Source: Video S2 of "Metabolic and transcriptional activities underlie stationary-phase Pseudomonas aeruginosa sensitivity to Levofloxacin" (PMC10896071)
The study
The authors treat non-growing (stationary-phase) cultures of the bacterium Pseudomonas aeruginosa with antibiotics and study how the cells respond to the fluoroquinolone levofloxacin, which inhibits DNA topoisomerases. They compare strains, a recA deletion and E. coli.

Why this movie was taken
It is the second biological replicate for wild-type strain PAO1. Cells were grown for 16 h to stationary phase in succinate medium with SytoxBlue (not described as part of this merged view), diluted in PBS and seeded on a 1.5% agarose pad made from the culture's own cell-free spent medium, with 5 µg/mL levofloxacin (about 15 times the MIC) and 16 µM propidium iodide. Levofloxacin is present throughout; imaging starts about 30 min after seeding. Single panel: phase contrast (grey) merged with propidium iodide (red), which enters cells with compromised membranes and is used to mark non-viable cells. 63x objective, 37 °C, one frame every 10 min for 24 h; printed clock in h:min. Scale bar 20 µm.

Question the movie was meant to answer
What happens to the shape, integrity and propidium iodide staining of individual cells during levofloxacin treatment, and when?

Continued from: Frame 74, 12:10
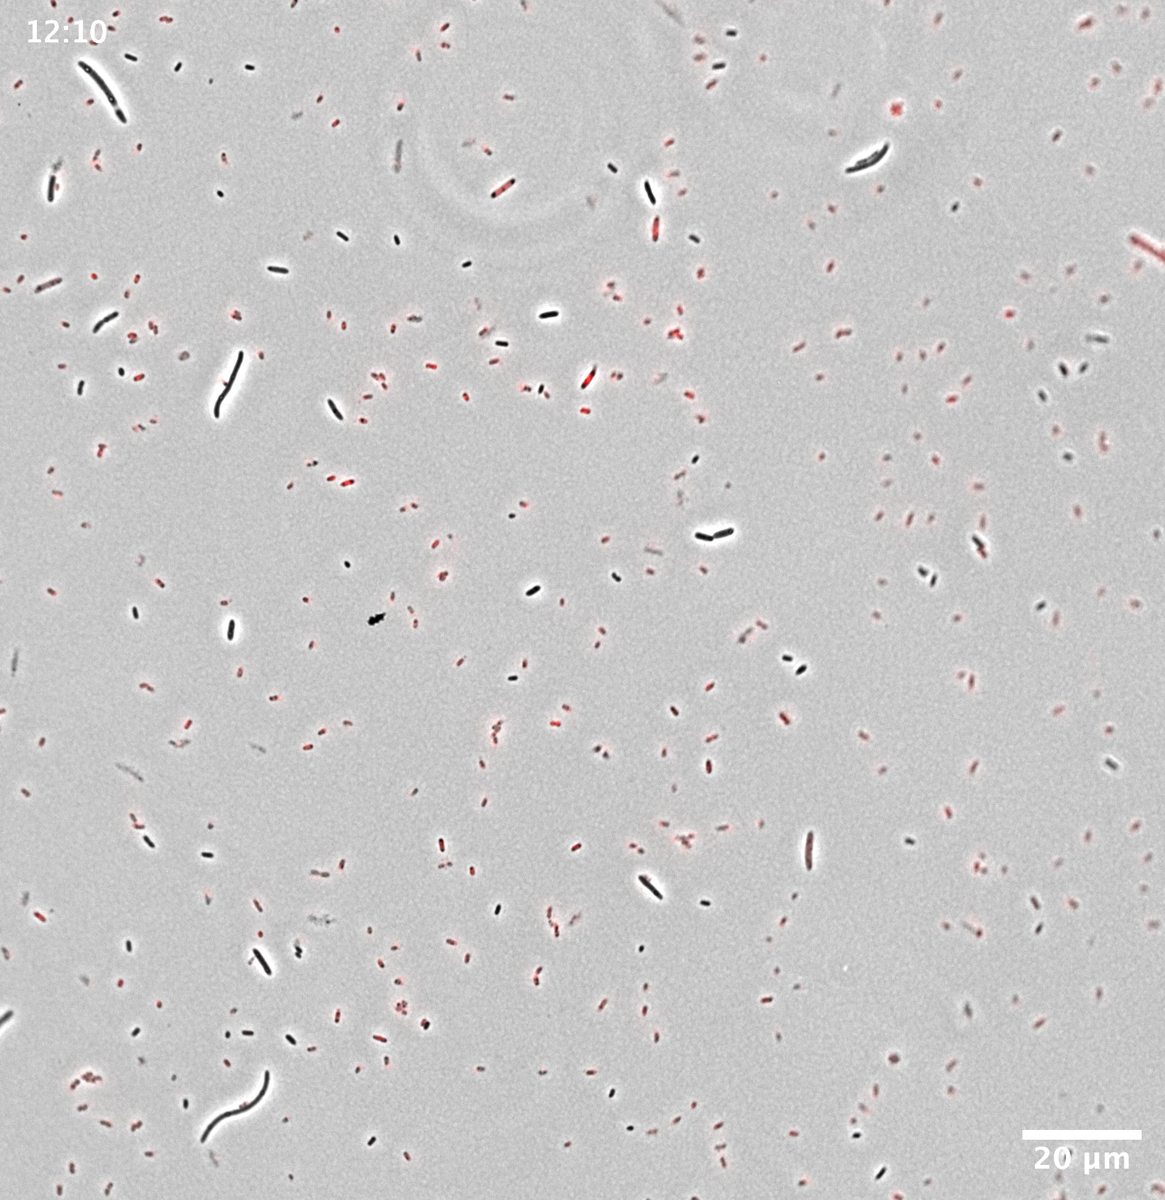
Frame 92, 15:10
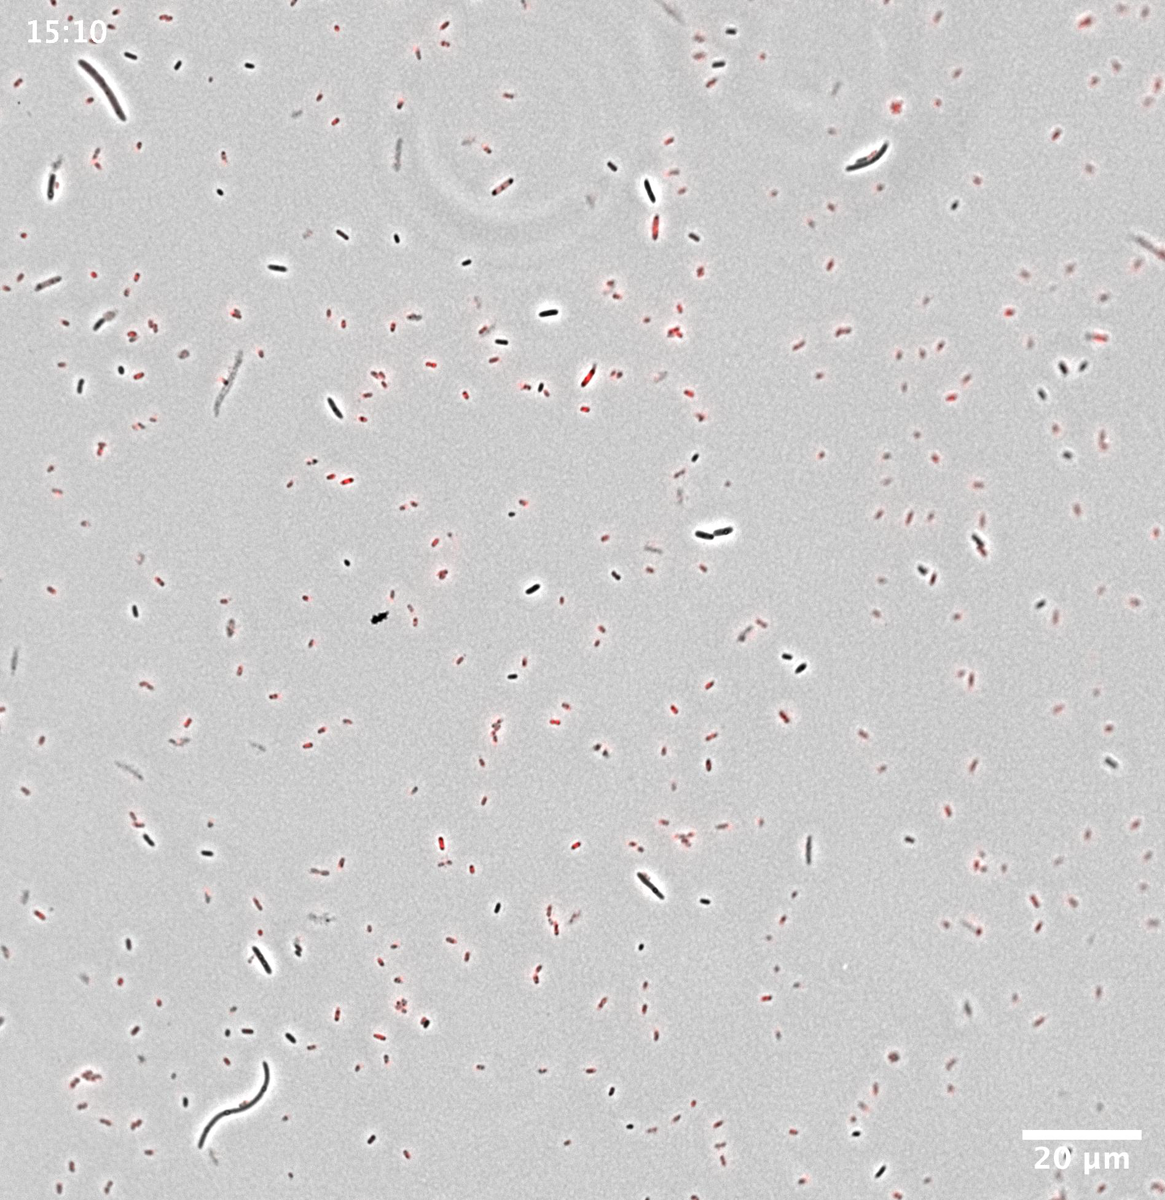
Abrupt lysis and slow permeabilization still proceed in parallel under levofloxacin. The 11 µm rod that had kept lengthening is dark at 12:40 but an empty, ragged remnant at 12:50, consistent with sudden wall failure; continued growth did not protect it. A rod of about 3.5 µm first admits a little dye from 13:10 while still rod-shaped, swells into a stained oval at 13:40 and is pale by 13:50, so here the membrane leaked before the shape gave way. In a constricted, enlarged rod one half has swollen and paled while the other stays dark, again implying separate compartments.

The filament at the field edge loses much of its propidium iodide signal and leaves a pale remnant, so nucleic acid probably leaked out or was degraded. A few short rods newly stain without elongating, while many still exclude dye.

The 13 µm filament's gap lasts until 13:50 and is closed at 14:00, but this is not recovery. From about 14:10 the filament slowly fades in phase and takes up propidium iodide, still faintly at 15:10. The cytoplasm had probably retracted locally inside the wall and spread back when the membrane began to leak and the osmotic imbalance relaxed. Ciprofloxacin is known to give similar pale gaps in *E. coli* through membrane damage [PMC8055701]. The longest filament reaches 19–20 µm, so its stall at 11:50 was only a pause or slowdown.

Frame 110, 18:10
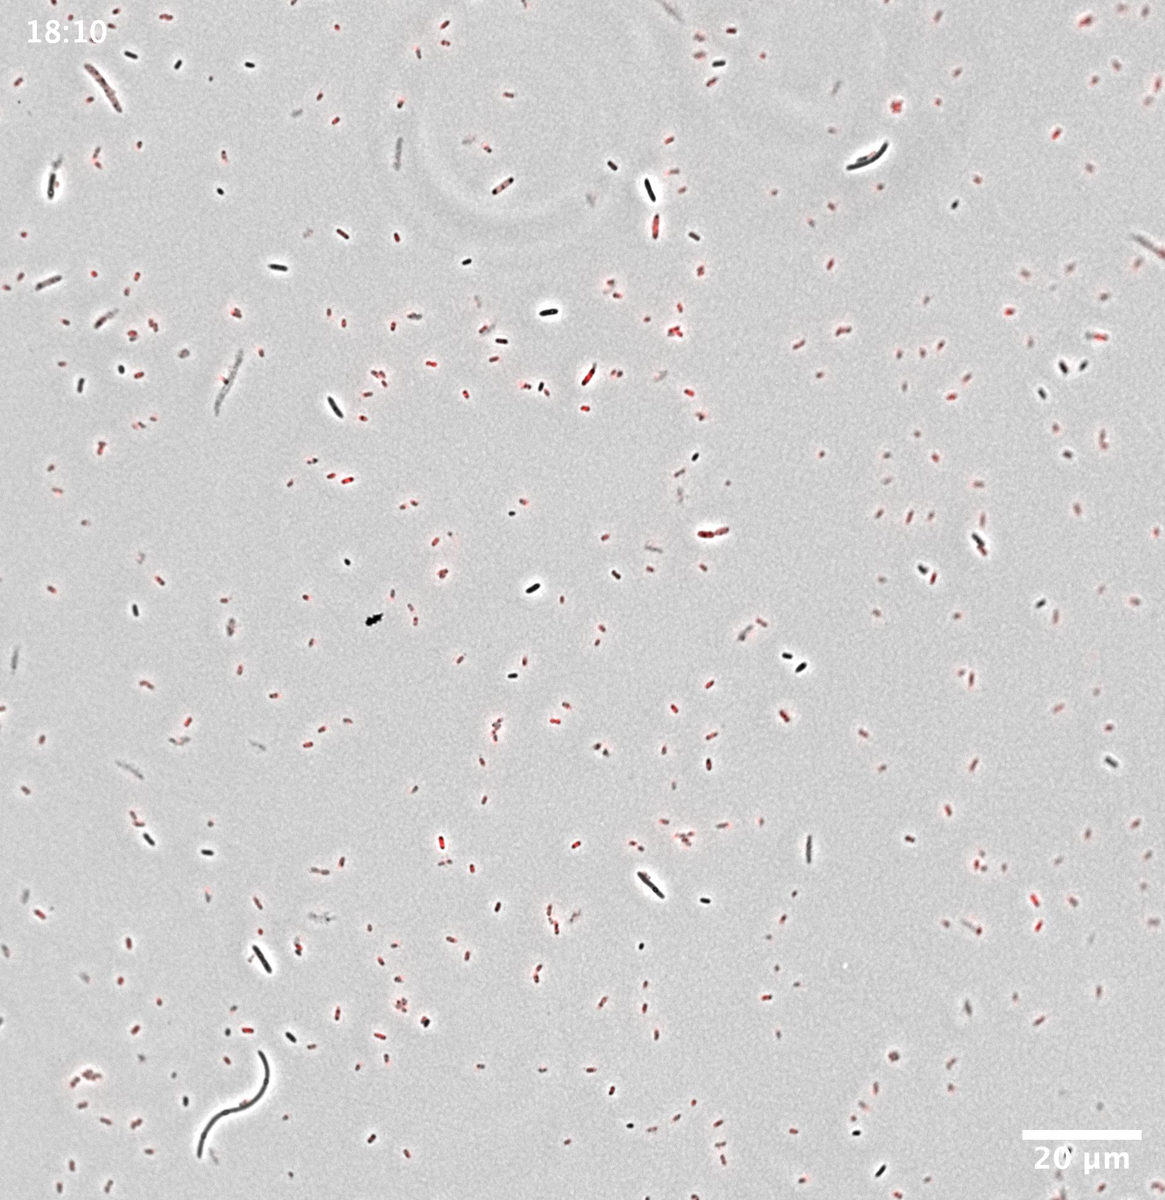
Permeabilization without bursting now dominates, and I see no clear new explosive lysis. The 13 µm filament, already faintly stained at 15:10, keeps taking up propidium iodide slowly until 17:00, then jumps in brightness at 17:10 as it shortens from about 12 to 11 µm; by 18:10 it is roughly 10 µm. Its membrane thus leaked for about three hours before a sharper failure. The wall of a live rod is stretched by turgor, so the step probably marks loss of the remaining pressure with the peptidoglycan largely intact. Condensation of the cytoplasm inside the wall could add to the shortening.

In a joined pair of enlarged rods, one partner stains by 15:40 and the other only between 16:10 and 16:40. They must have had separate cytoplasms, so septation was probably complete; the pair also shortens slightly as it stains. The half that stayed dark when its neighbour emptied before 15:10 also stains, by about 17:10.

Several short rods newly stain without elongating, showing again that little-grown cells also lose integrity. The longest filament still excludes dye and reaches roughly 23 µm, so it keeps building envelope some 18 hours into imaging. Many short rods remain dark.

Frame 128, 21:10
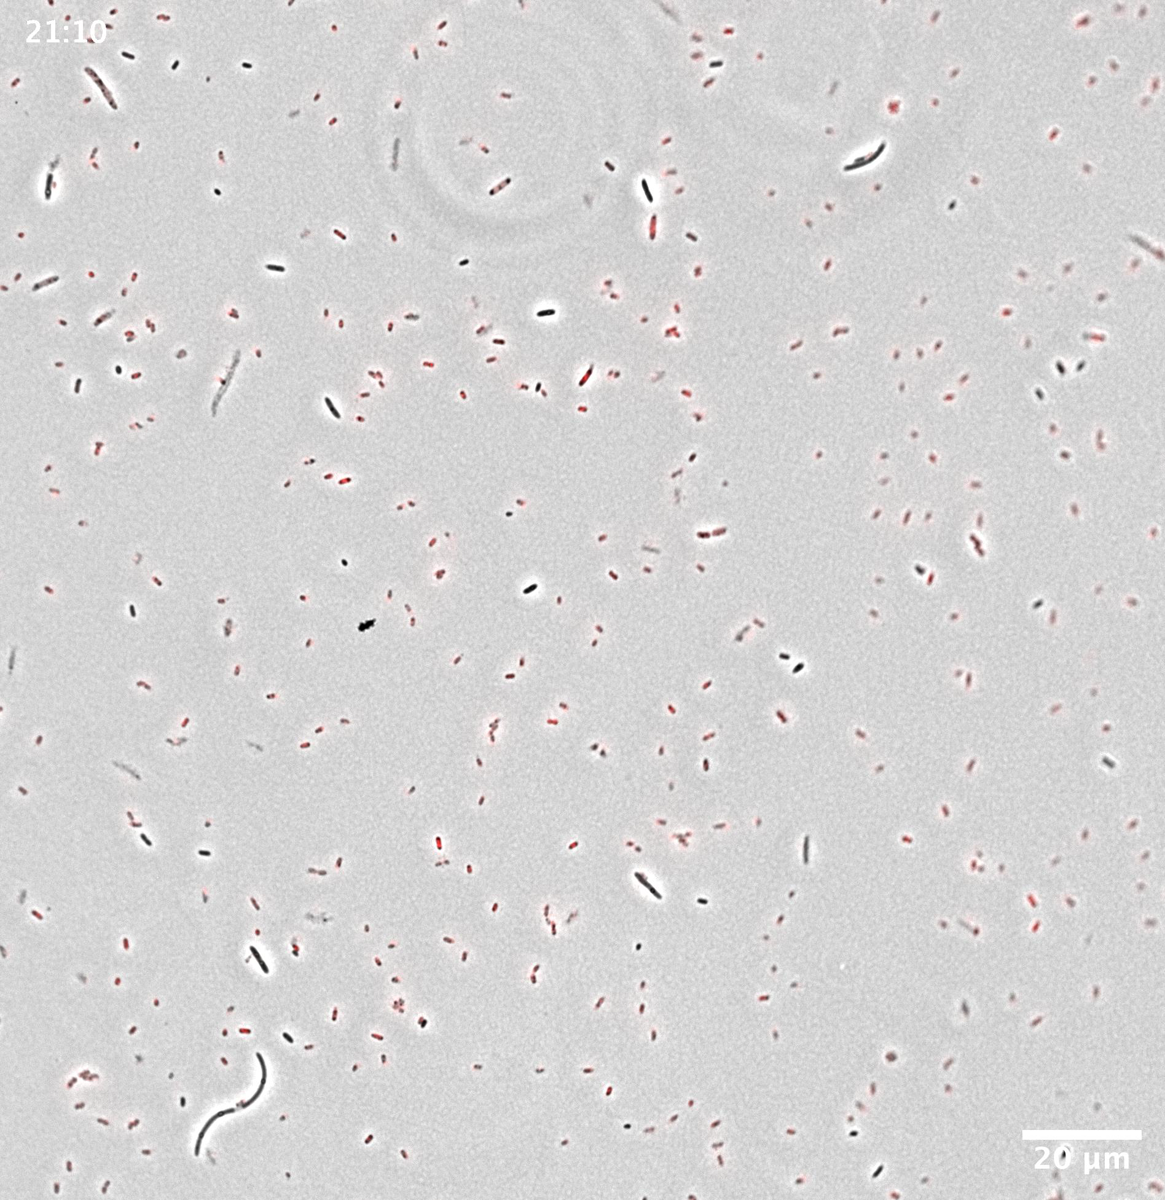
The population is close to arrest under levofloxacin: I see no clear new elongation and no explosive lysis, so slow permeabilization is now almost the only visible route of death. Several short rods that excluded propidium iodide at 18:10 now stain while keeping their size and outline, as does one kinked, enlarged rod. Their membranes fail without wall rupture, probably because starved, damaged cells can no longer maintain the envelope, though propidium iodide does not show the cause.

The longest filament has stopped lengthening at roughly 23 µm. At 21:10 it shows a pale break near its middle that was not evident at 20:50, with both halves dark and dye-excluding. This could be late septation or local cytoplasmic retraction. The 13 µm filament formed a similar gap, closed it as it began to admit dye and died, so I cannot call this division.

The stained pair of enlarged rods dims and shows a clearer gap, probably from nucleic acid loss, although dye bleaching could contribute. Some short and enlarged rods still exclude dye, which does not prove they could regrow.

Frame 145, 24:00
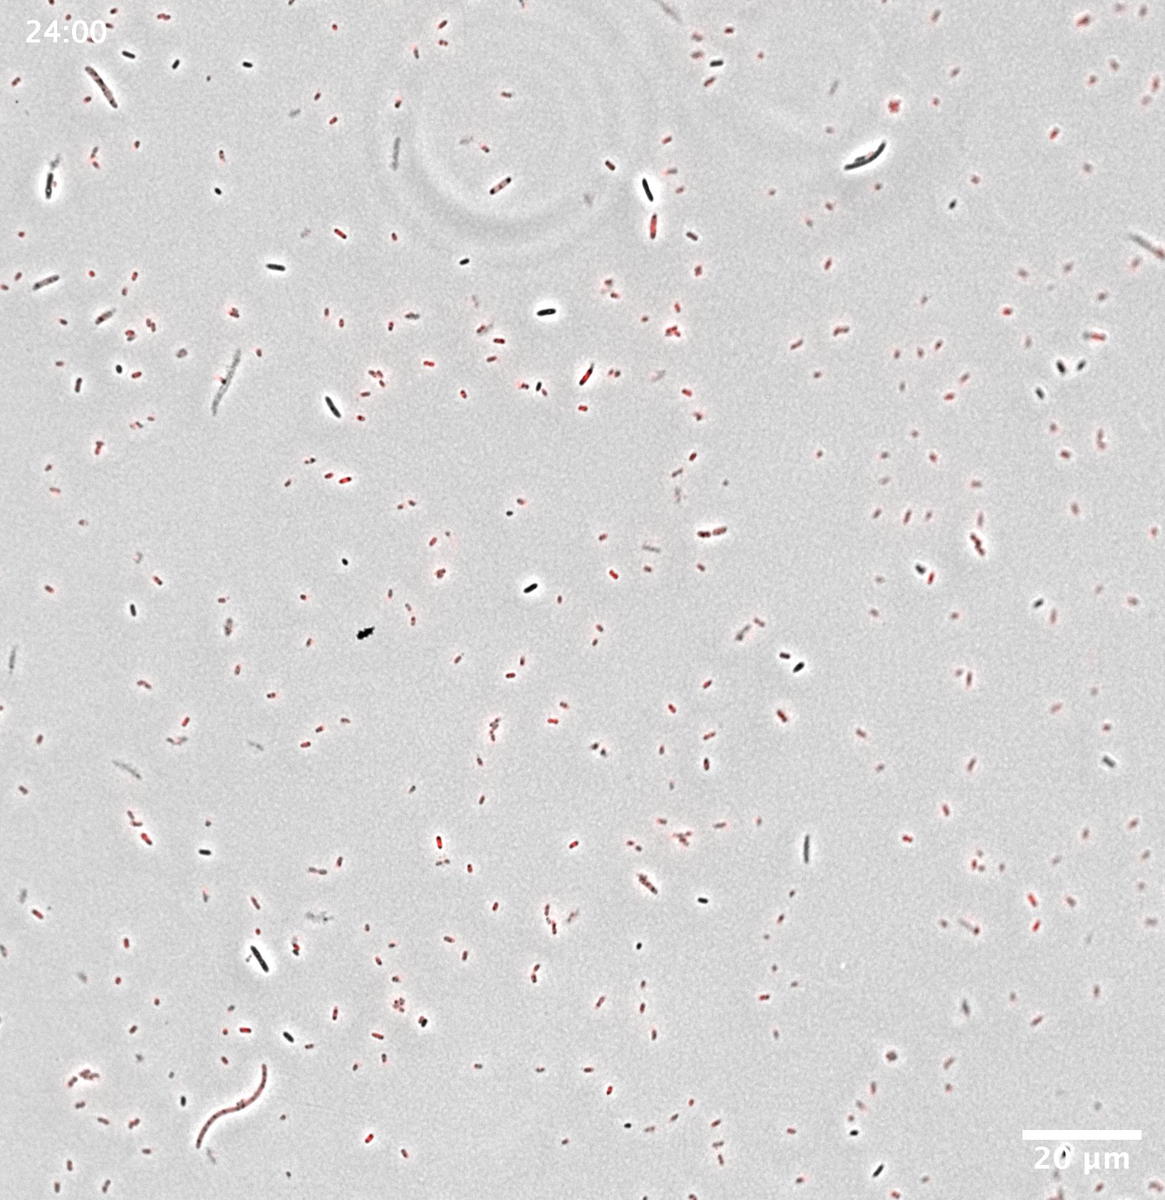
Permeabilization without bursting finally reaches the longest filament under levofloxacin. Its mid-cell break is closed by 21:40, when it still excludes propidium iodide; dye then enters from about 22:00–22:10 and fills both former halves by 22:20–22:40. As the dye enters it shortens from roughly 23 to 20 µm, most of this by 22:20, and ends near 19 µm, curved and intact in outline, so its turgor probably collapsed inside a persisting wall. Because the break vanished before death, the septation I considered at 21:10 now looks less likely than local cytoplasmic retraction. The order matches the 13 µm filament: a gap opens, closes and is followed within about half an hour by dye, perhaps because a leaking membrane lets the retracted cytoplasm spread back.

An enlarged rod of about 6 µm stains by 21:40, then shortens and pales, suggesting continued loss of contents. A few short rods also newly stain without elongating.

I see no new growth or explosive lysis. After 24 hours about 30 cells, roughly one in six of those that excluded dye at the start, still look dark and dye-excluding. Some have enlarged and others have not, so membrane failure remains asynchronous and incomplete; their viability is untested here.

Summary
Levofloxacin traps topoisomerases on cleaved DNA, and even starved *P. aeruginosa* uses these enzymes. At 00:00 most cells are short, dark, dye-excluding rods, but a substantial minority already stain. From about 01:30 a subset elongates, so some cells are making new envelope despite starvation. Lengthening without separation fits an SOS division block, but the authors' recA-deletion movies also show elongation, and a few cells here complete division, so the block is neither universal nor shown to be SOS. Between about 02:00 and 13:40, some cells abruptly empty, and others swell or round before collapsing; losses peak between 03:00 and 06:00. This suggests wall failure, possibly caused by the RecA-dependent pyocin-cluster endolysin [PMC4834629]. The recA-deletion movies show very little early abrupt emptying, which supports a RecA-dependent cause but does not identify the enzyme. In parallel, short and elongated cells take up propidium iodide while keeping their rod shape, so their membranes leak within a persisting wall. After about 15:00 this is almost the only visible route. The longest filament reaches roughly 23 µm by 18:10, then stops lengthening and stains from about 22:00–22:10. Roughly one in six of the cells that excluded dye at the start still do so at 24:00.

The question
The movie answers it partly. Shape change and loss of integrity are clear and asynchronous. Elongation begins by 01:30–03:00 and is obvious at 06:00. Sudden emptying shows for example at 02:20–02:30, 11:50–12:00 and 12:40–12:50; rounding with staining shows at 03:00–03:10 and 05:30–06:00. Staining without bursting runs throughout, mostly in little-grown rods, and dominates at 15:10–24:00. Emptied cells stain weakly, so propidium iodide alone undercounts death. Cells already stained at 00:00 cannot be timed, because imaging starts 30 minutes into exposure. Without an untreated control, I cannot assign every change to levofloxacin, nor can dye exclusion establish that the remaining cells are viable.

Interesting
1. In two long filaments a pale gap opens, closes, and dye then enters: open 12:00–13:50 with dye from about 14:10 in one, and open 21:10–21:30 with dye from about 22:00 in the other. Local cytoplasmic retraction may be an early sign of envelope failure, and closure may mark the first leak; ciprofloxacin causes similar pale gaps through membrane damage in *E. coli* [PMC8055701]. My confidence is low to moderate, with two cells. Membrane, wall and cytoplasmic labels would separate retraction from septation.

2. Joined compartments fail independently. One half of a kinked pair is empty by 10:00, while its partner is still dark and unstained at 24:00. I am fairly sure their cytoplasms were separate, but less sure why fates differ. An SOS or pyocin-lysis reporter, with endolysin mutants, could test whether induction differs between sisters.

3. Filaments shorten as they stain, from about 12 to 8–10 µm and from 23 to 19 µm, with a sudden step when dye entry speeds up. This probably reflects turgor loss inside a mostly intact wall, perhaps with cytoplasmic condensation; I am moderately confident. Labelling the wall and comparing the shortening with hyperosmotic shock of live filaments would test it.

